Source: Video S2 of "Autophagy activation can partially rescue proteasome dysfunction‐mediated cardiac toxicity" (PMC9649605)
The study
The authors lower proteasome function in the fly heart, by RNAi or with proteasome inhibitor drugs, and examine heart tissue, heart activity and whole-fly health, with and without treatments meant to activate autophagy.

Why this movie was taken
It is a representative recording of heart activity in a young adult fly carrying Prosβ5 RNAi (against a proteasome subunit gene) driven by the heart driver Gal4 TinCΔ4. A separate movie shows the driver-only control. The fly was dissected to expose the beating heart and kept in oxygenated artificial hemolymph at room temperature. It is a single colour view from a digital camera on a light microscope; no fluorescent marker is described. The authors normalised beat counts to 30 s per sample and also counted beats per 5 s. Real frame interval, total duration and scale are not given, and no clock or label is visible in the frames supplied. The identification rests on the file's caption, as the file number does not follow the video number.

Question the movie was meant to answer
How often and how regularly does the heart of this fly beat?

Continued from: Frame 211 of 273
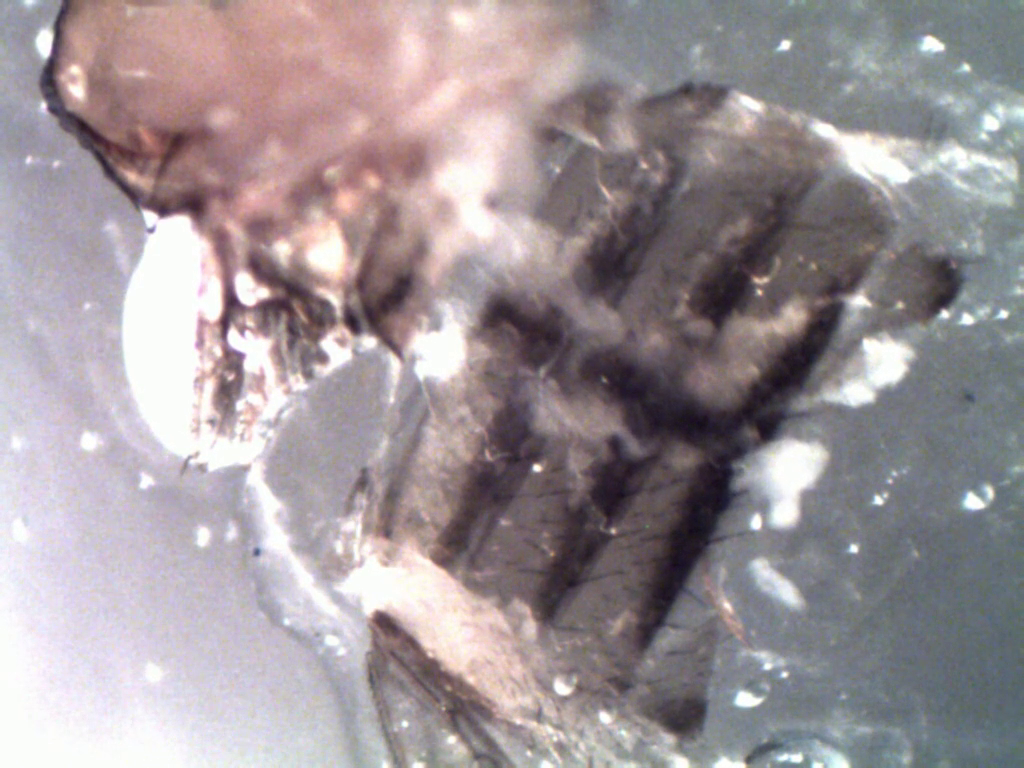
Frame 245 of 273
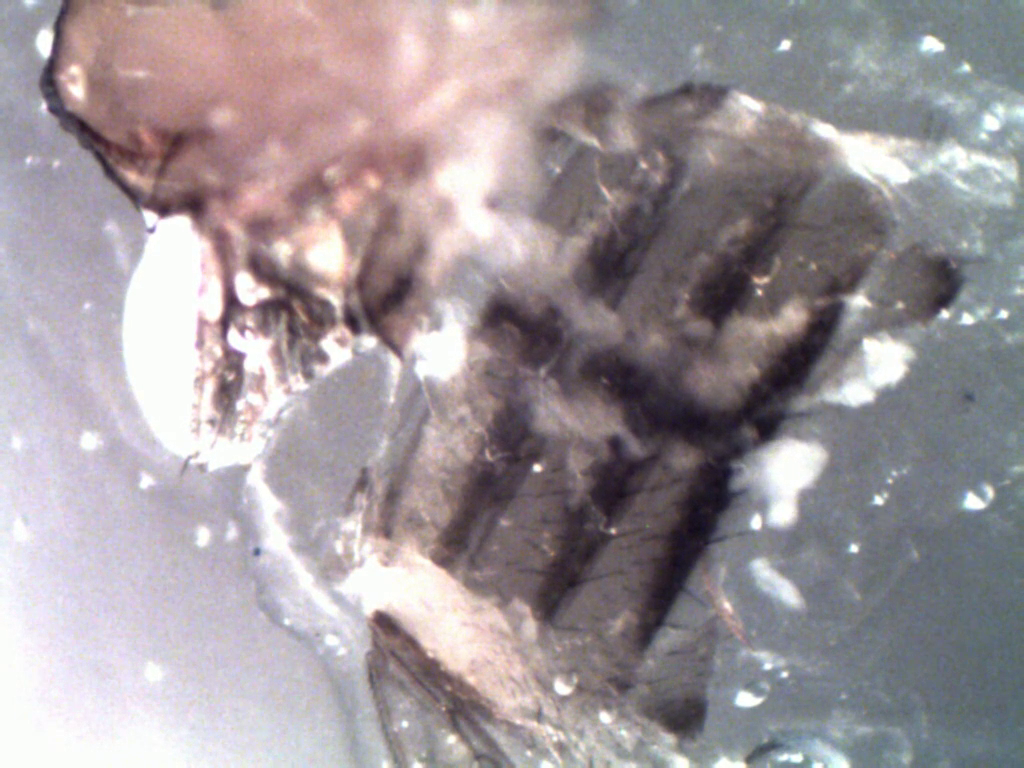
The heart restarts at frame 218 after a pause of 69 still frames, about as long as 25 of its beats. The front midline tissue jerks in a single frame from complete rest, at once with full strength, and about eleven beats follow by 245, mostly two or three frames apart, with one gap of five.

The restart shows that the silence was reversible and that the contractile machinery was intact throughout. Alternating silence and beating at nearly the same pace suggests a pacemaker that switches between firing and not firing, rather than one that is simply slow. Such switching could come from unstable membrane currents or calcium cycling in cardiomyocytes; surviving nerve input or a shift in beating direction could also do it. The carcass did not move at the restart. The rear pale tissue kept its own slower rocking before and after, so it neither started the heart nor followed it.

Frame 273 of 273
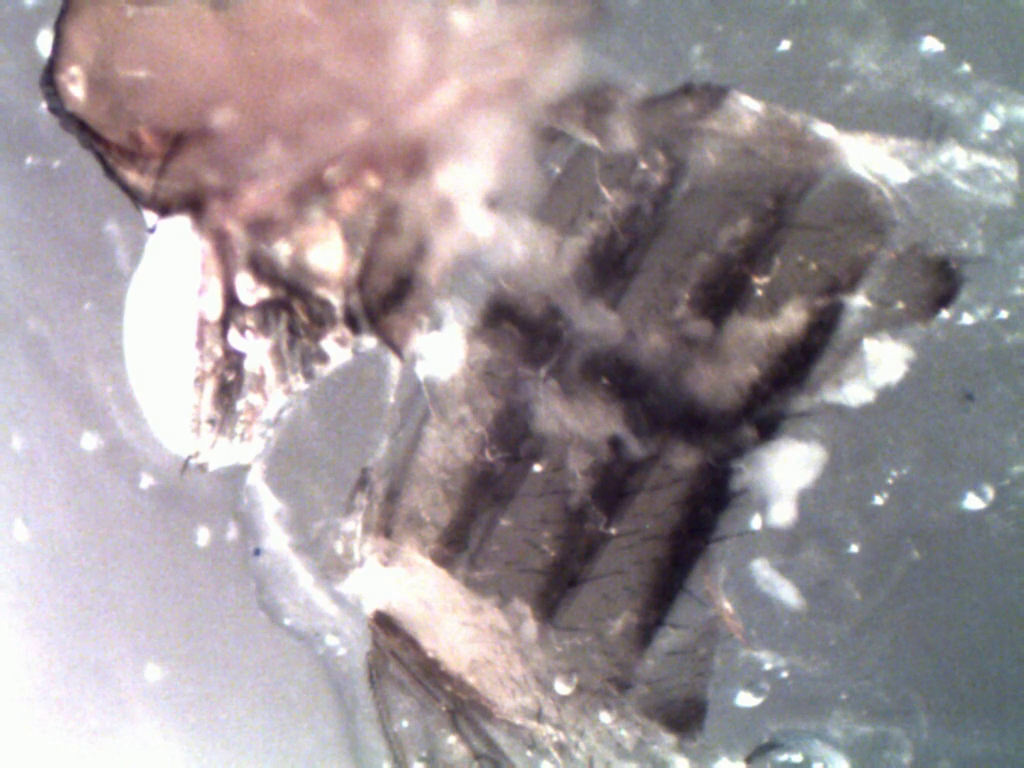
The heart is beating when the recording ends. About eleven contractions fall between frames 246 and 273, every two or three frames, including one in the final frame, and the front midline tissue relaxes to the same place after each. This last run has no long gap, and its pace is close to that of the first beating period.

Beating is thus fairly even within a run, while the larger irregularity lies in whether the heart beats at all. A rate averaged over the recording would hide this, because still stretches and active runs would blend into one moderate number. Losing a proteasome subunit probably harms cardiomyocytes over days, so the relevant comparison is with driver-only hearts, not with earlier moments here. Beats could be converted to a rate per second only with a known frame interval, and contractions briefer than a frame may have been missed.

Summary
The fly heart is a tube of cardiomyocytes under the dorsal midline of the abdomen that paces itself, narrowing to drive hemolymph and refilling through ostia. Its contractile proteins need continual turnover, partly by the proteasome, which Prosβ5 RNAi should impair in these cells, although nothing here reports the knockdown.

Times can be given only as frame numbers. The heart is silent in frames 1–37, beats from 38 to 148, is silent for 69 frames, and beats again from 218 to the last frame, 273. Beats show as quick pulls on soft tissue at the front of the midline, each lasting one or two frames, while the segmental plates stay still. The first run slows at its end, from about three frames per beat to four and five, and then stops. It restarts at full strength, so triggering of beats, more than contractile force, seems to fail. Pale tissue at the rear end rocks throughout on a slower cycle of about ten frames, including during the silences. The heart wall itself is not resolved, and no beat can be read in the rear half of the tube.

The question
The heart beats in runs, about every two to three frames, broken by long silences. I count about 41 beats in frames 38–148 and 22 in 218–273, roughly 63 in 273 frames; a few were caught only partway and very brief ones may be missing. Within runs the spacing is fairly even, mostly two to three frames with a few gaps of four or five, but sampling is too coarse to judge finer regularity. The 69-frame pause lasts about 25 beats. In the driver-only movie the heart beats about every three frames and its longest still stretch is seven or eight frames, about three beats, so this heart is clearly less continuous. That is one fly each, with an unknown frame interval, so a rate per 5 s or 30 s cannot be given and the RNAi effect is suggested, not proved. In other semi-intact young flies hearts typically beat regularly at 1–3 per second (PMC5459509).

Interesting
1. The heart lengthens its intervals before stopping, yet the last and first beats around the pause are strong. An unstable pacemaker, through membrane currents or calcium cycling, is my best guess, at moderate confidence; a normal pause linked to reversal of beating, or surviving nerves, could look the same. Calcium imaging with membrane recording across a pause, in fully denervated knockdown and control hearts, would test it.

2. The tissue at the rear end rocks about every ten frames and is out of step with the heart. Visceral muscle of the hindgut or reproductive tract, which can have its own rhythm (PMC1526757), is likely; slow beating of the rearmost heart is less likely. A muscle and gut stain, or removing the tissue, would decide. If beats were counted by eye, this movement could be mistaken for the heart during the silences.

3. Only the front of the midline moves with the beat. The wide conical chamber may simply be easiest to see, or the rear chambers may not be following. I favour the first, at low confidence. Clearing the covering tissue and filming every chamber at high speed would show whether each beat travels along the whole tube.

